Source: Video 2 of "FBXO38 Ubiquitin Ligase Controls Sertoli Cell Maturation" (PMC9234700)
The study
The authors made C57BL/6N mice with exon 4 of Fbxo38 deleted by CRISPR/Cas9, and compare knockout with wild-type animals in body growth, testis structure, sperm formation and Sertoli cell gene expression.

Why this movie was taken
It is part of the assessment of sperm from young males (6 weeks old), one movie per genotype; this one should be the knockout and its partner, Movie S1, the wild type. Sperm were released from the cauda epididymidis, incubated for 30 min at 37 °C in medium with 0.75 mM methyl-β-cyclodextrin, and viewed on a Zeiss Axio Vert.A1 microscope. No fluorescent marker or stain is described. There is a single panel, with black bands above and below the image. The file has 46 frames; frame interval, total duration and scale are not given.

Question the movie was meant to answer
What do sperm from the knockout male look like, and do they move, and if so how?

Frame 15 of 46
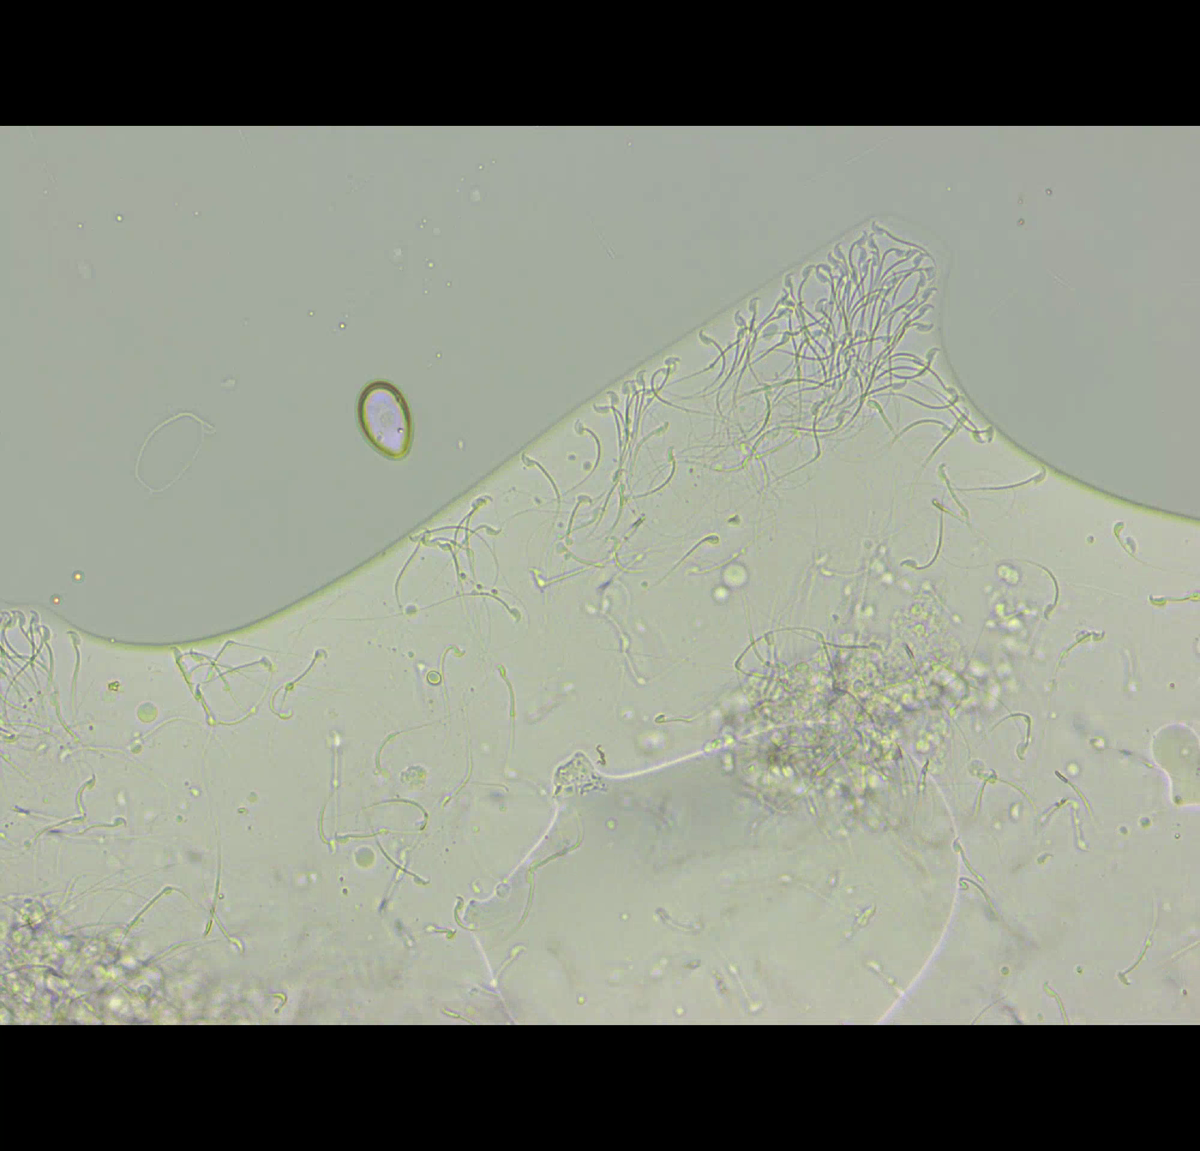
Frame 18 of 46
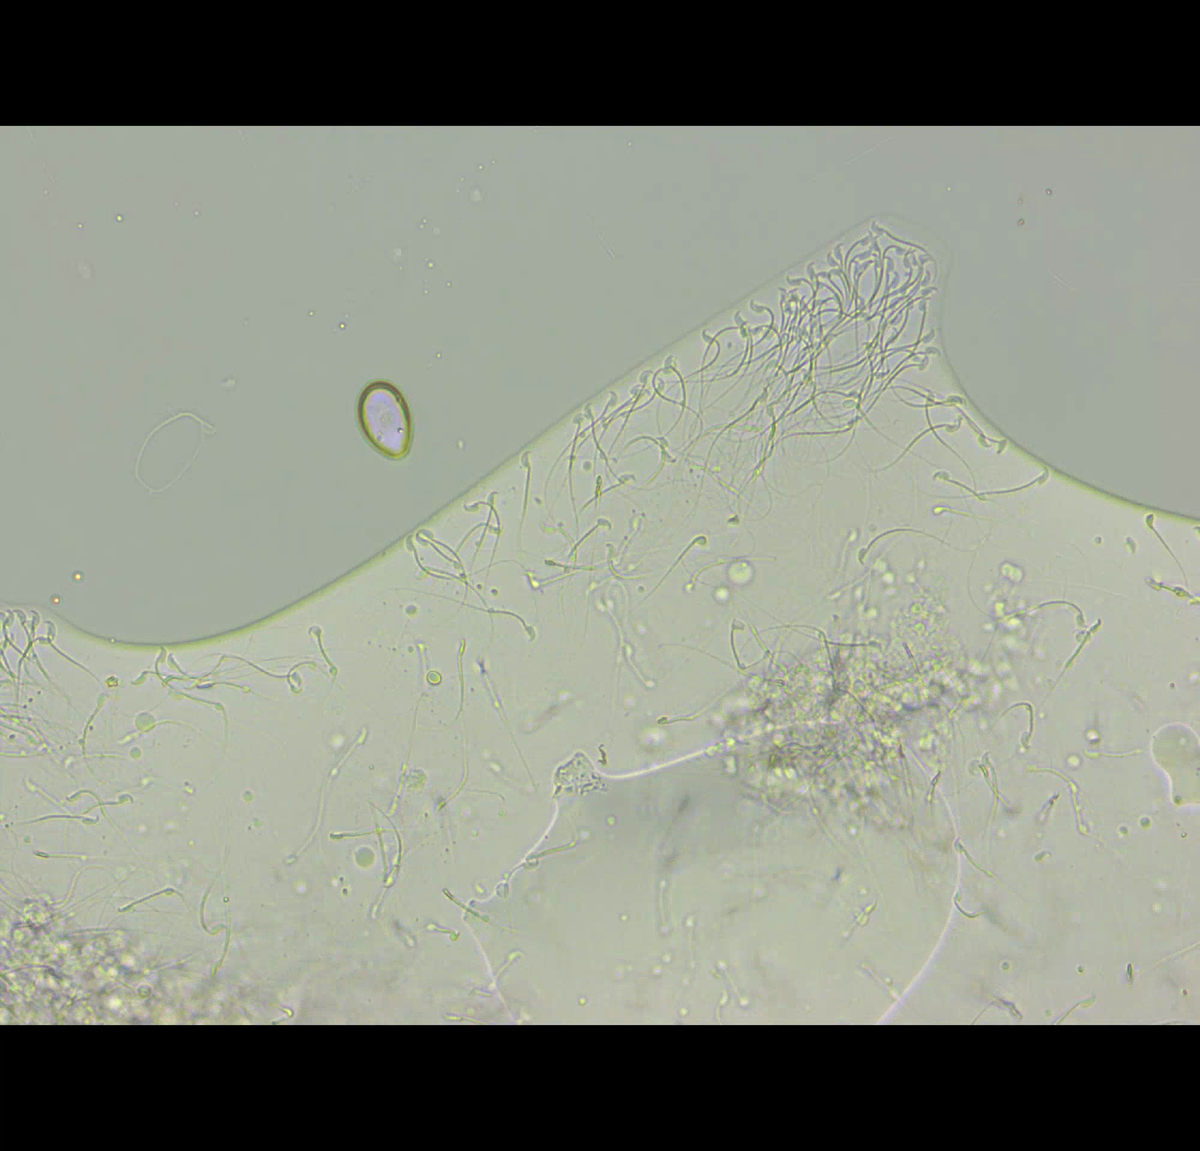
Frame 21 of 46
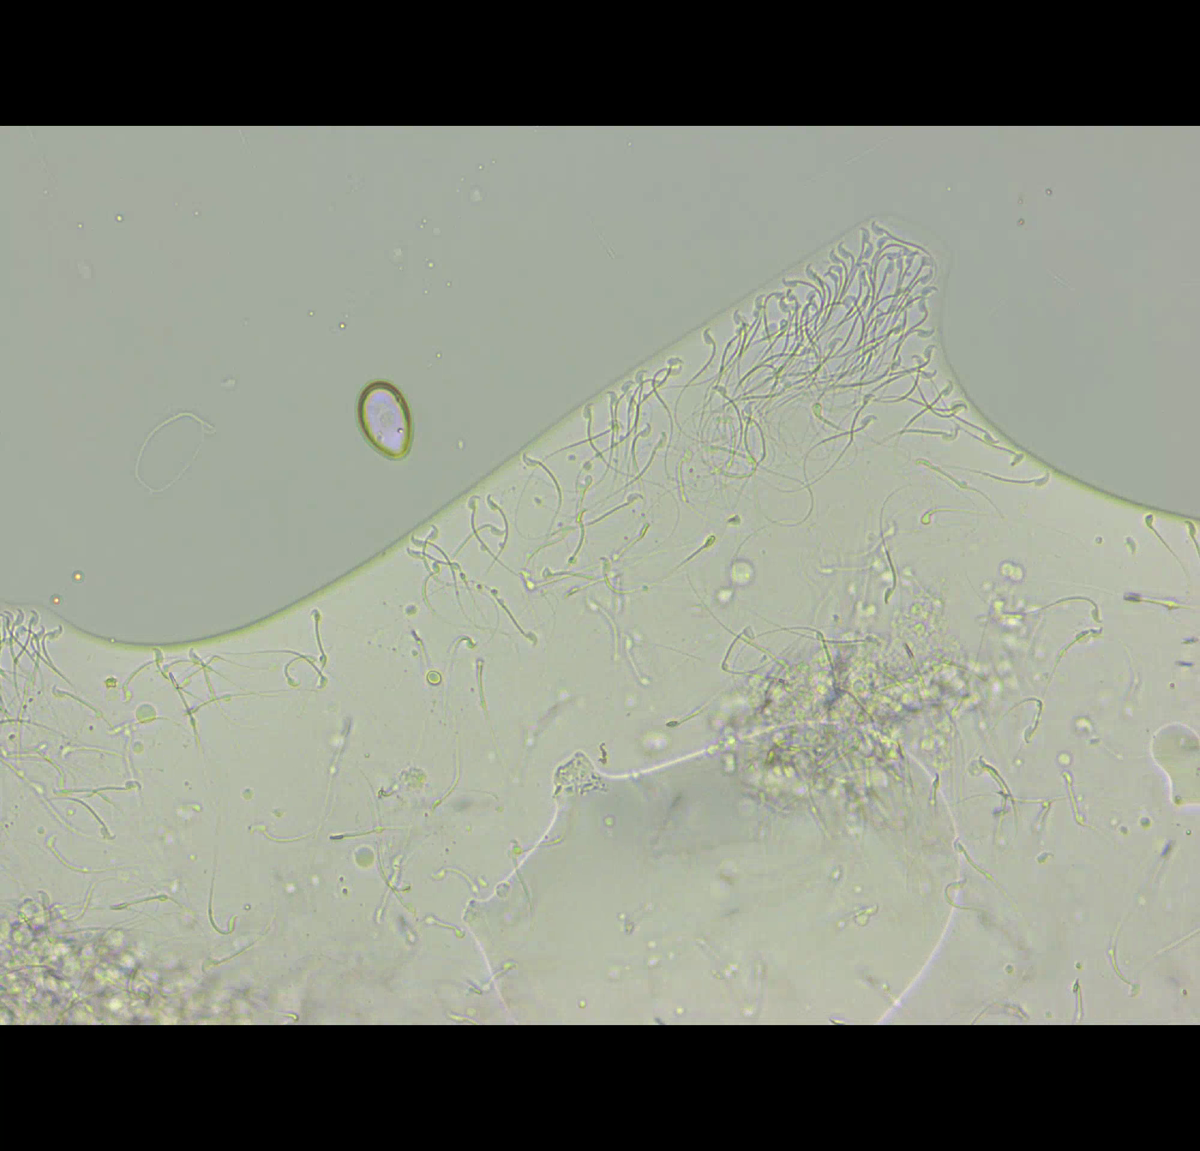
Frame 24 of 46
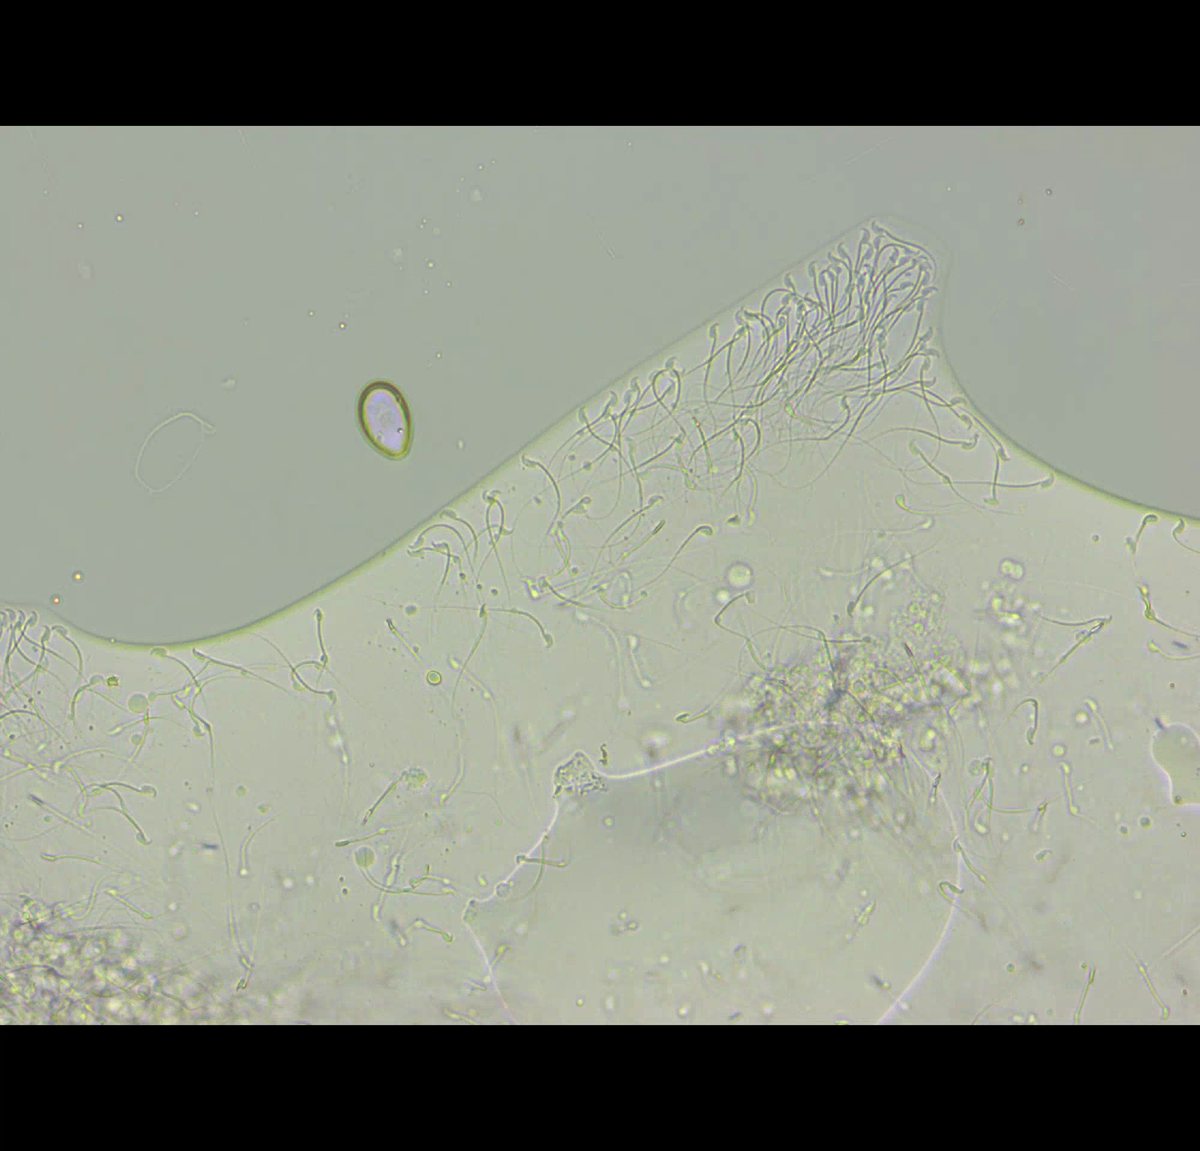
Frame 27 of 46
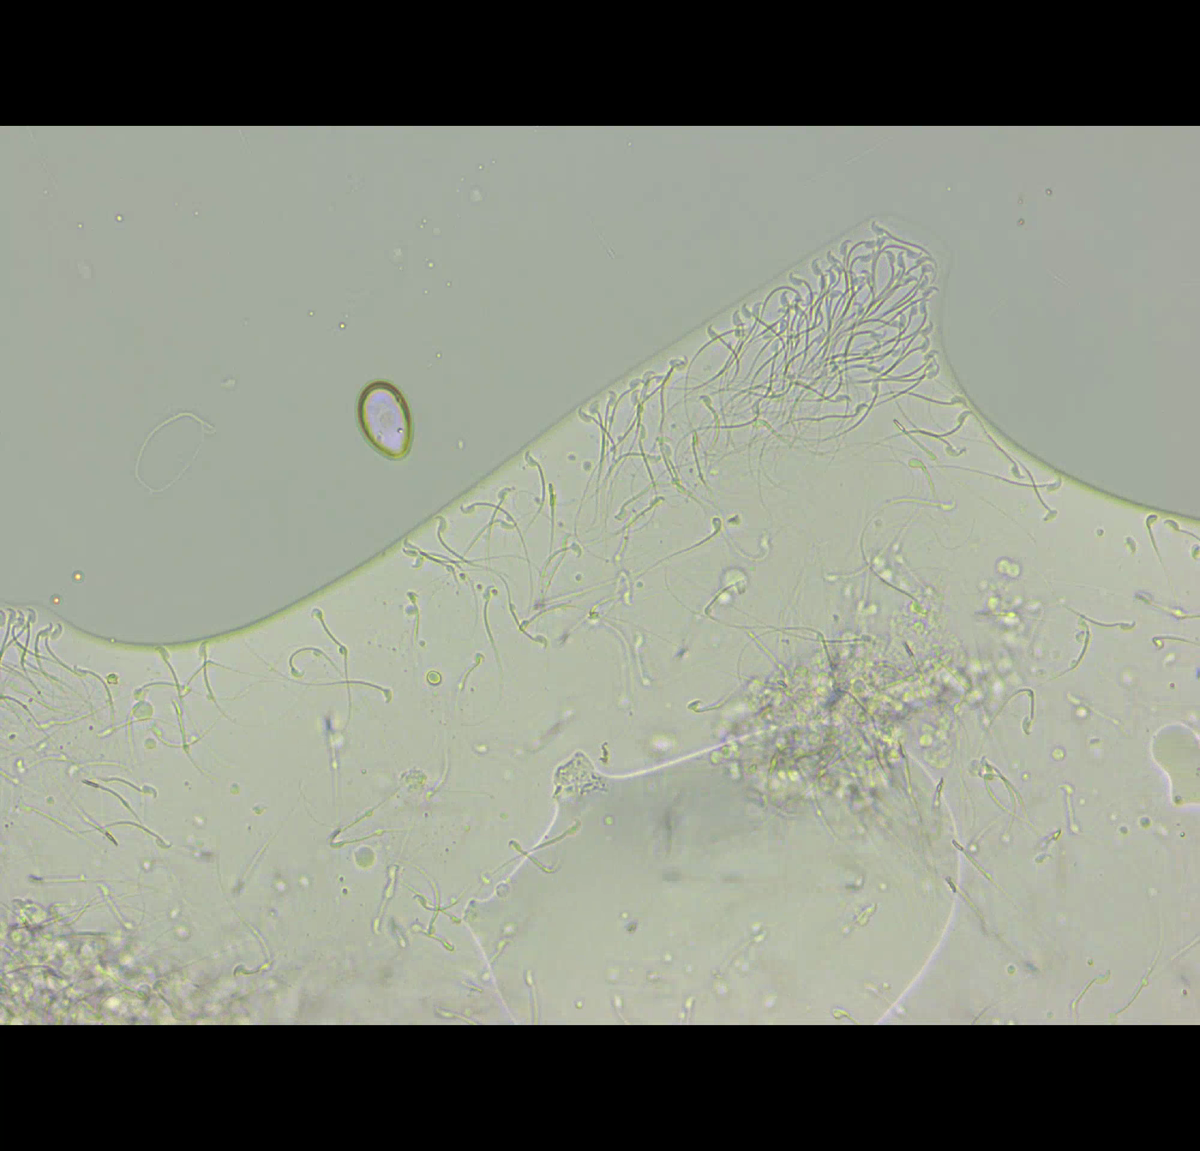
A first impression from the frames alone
Folded sperm swims bend first about a flexible hinge. Seen: the sharp corner leaves the clump around frames 21-24 and moves several midpiece lengths. The hooked head and front limb are held off to the side and the long rear limb trails back toward the clump. The angle repeatedly widens and tightens (wider near frames 28-31, tighter near 33-34, wider again at 45, tight at 46), but the corner never opens. Inference: the principal piece drives the cell while the midpiece acts as a passive arm on a compliant hinge near the midpiece-principal piece junction. This differs from a rigid, welded hairpin. Established: another mouse mutant has hairpin sperm that swim backward with a non-beating midpiece (PMC9941515). The cause here is unknown, and bent cells also occur in the partner movie.

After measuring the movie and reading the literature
Bent sperm swims corner-first, corner barely flexes
One sharply bent sperm in the mutant mouse's movie really swims with its corner leading, but the corner stays within several degrees of a right angle while the thin tail behind it does most of the bending, and two sperm in the normal mouse's movie also swim corner-first.

A mouse sperm normally swims head first. The first reader picked out one sperm, in the movie matched to the Fbxo38 knockout, that travels with a sharp corner leading, and proposed a flexible hinge there.

The travel is real, in this one cell. Its corner moves 177 pixels net over 45 frames, 163 of them after frame 22, about four front-limb lengths, while bubble, debris and clump move 2.3 pixels or less. The head is held aside and the thin limb trails. From frame 33 both limbs are clear of the cell that crosses them earlier.

Large hinge movement is not supported. The angle at the corner is 91 +/- 8 degrees over 31 frames, or 90 +/- 6 without one visible mistrace. The frames called wide and tight give 86-92 (28-31), 84-89 (33-34), 87-89 (45) and 83 (46). Synthetic corners of 60-120 degrees are recovered within 3 degrees on average (medians), with scatter of 4-7.5, so big swings would have shown. Further along the thin limb the angle ranges from 35 to 98 degrees (13 frames). The tail does most of the bending.

Some measurements go the other way. The corner angle correlates with the angle 18-30 pixels behind it (rho 0.68, 16 frames; 0.50, p = 0.06, with a separate trace), and two traces of the same frames differ by up to 9 degrees. So slight flexing, or leakage of tail bending into the measure, remains possible. The measured Video1 cell also has readings of 106 and 115.

Corner-first swimming is not confined to the knockout: Video1, matched to wild type, has two such cells. One was measured, 91 +/- 8 degrees over 22 frames. In all, 3 of 3 bent swimmers followed lead with the corner, and 2 of 3 have a measured angle. Frequencies were not compared.

Cause is untested. A granule inside the corner, where thick limb gives way to thin, suggests a retained cytoplasmic droplet near the annulus, but nothing was stained. A passive midpiece is inferred, not shown.

The paper reports no difference in sperm structure or motility at this age; the text and legends searched do not mention bending. Figures 2 and 3 show none. Fig. S3C, the relevant image, could not be displayed. The nearest known result is the Odf4 mutant, whose hairpin sperm swim backward with an immotile midpiece and a droplet, and whose wild-type controls are 6.3% hairpin.

Verdict: a true sighting of a known, non-specific sperm form, with the large-swing hinge removed.

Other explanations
Compliant hinge with large swings (first reader): the cited wide and tight frames differ by only a few degrees locally, while synthetic corners show that large changes would be read. About 4%.
Hinge with slight compliance (up to roughly 10 deg): not excluded; favoured by the local-to-mid correlation and by the 106 and 115 readings in Video1. About 13%.
Travelling bend: the front limb stays 33-46 px here and the corner stays at the thick-thin transition. About 2%.
Two overlapping cells: an anchored cell crosses the rear limb in frames 24-27, but from frame 33 both limbs are clear of it and move as one. About 1%.
Passive drift: static references move 2.3 px or less. Below 1%.
FBXO38-specific defect, a separate question: corner-first swimming occurs in both movies (1 and 2 cells); a difference in frequency is untested. About 3%.

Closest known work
Nearest: PMC9941515 (opened). Odf4-/- hairpin sperm with a large cytoplasmic droplet swim backward, midpiece immotile and principal piece motile; 6.3% of Odf4+/+ sperm are hairpin. Same: bent sperm, tail-driven backward travel, droplet, bent cells in wild type. Differs: mutant, over 90% bent, 180-degree hairpin, large droplet. Left as new: only frame-by-frame angles near 90 deg in two cells.
PMC5095606 (opened): Slc22a14-/- hairpin and V-shaped sperm at the midpiece-principal piece boundary, retained droplets; hypo-osmotic medium induces hairpins in wild type. Differs: mutant; no corner-angle tracing in the passages read.
PMC10875271 (opened): Tmem225 KO, V-shaped (<180 deg) and hairpin flagella counted along the epididymis. Differs: mutant, static shapes.
PMC10453820 (opened): Ttc6-/- hairpin at the same junction, circular swimming. Differs: mutant.
PMC4554921 (opened): droplet proteins, no match for bend terms.
PMC11094962, PMC7827751: seen in searches only.

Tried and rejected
First automatic trace jumped to crossing cells (frames 11, 12, 14, 15, 29-32) and gave 65-161 deg; replaced by a corridor-limited trace, checked by a second trace and by synthetic corners. Frame 30 (125 deg) is a visible mistrace and retraced to 86. Round-body drift by registration was unreliable. A front-limb bow measure depended on the trace end and was dropped. Earlier claim that the corner is fixed to within tracing error was withdrawn after a check. Not done: counts per genotype, rear-limb angles in Video1, corner angle of the second Video1 swimmer.

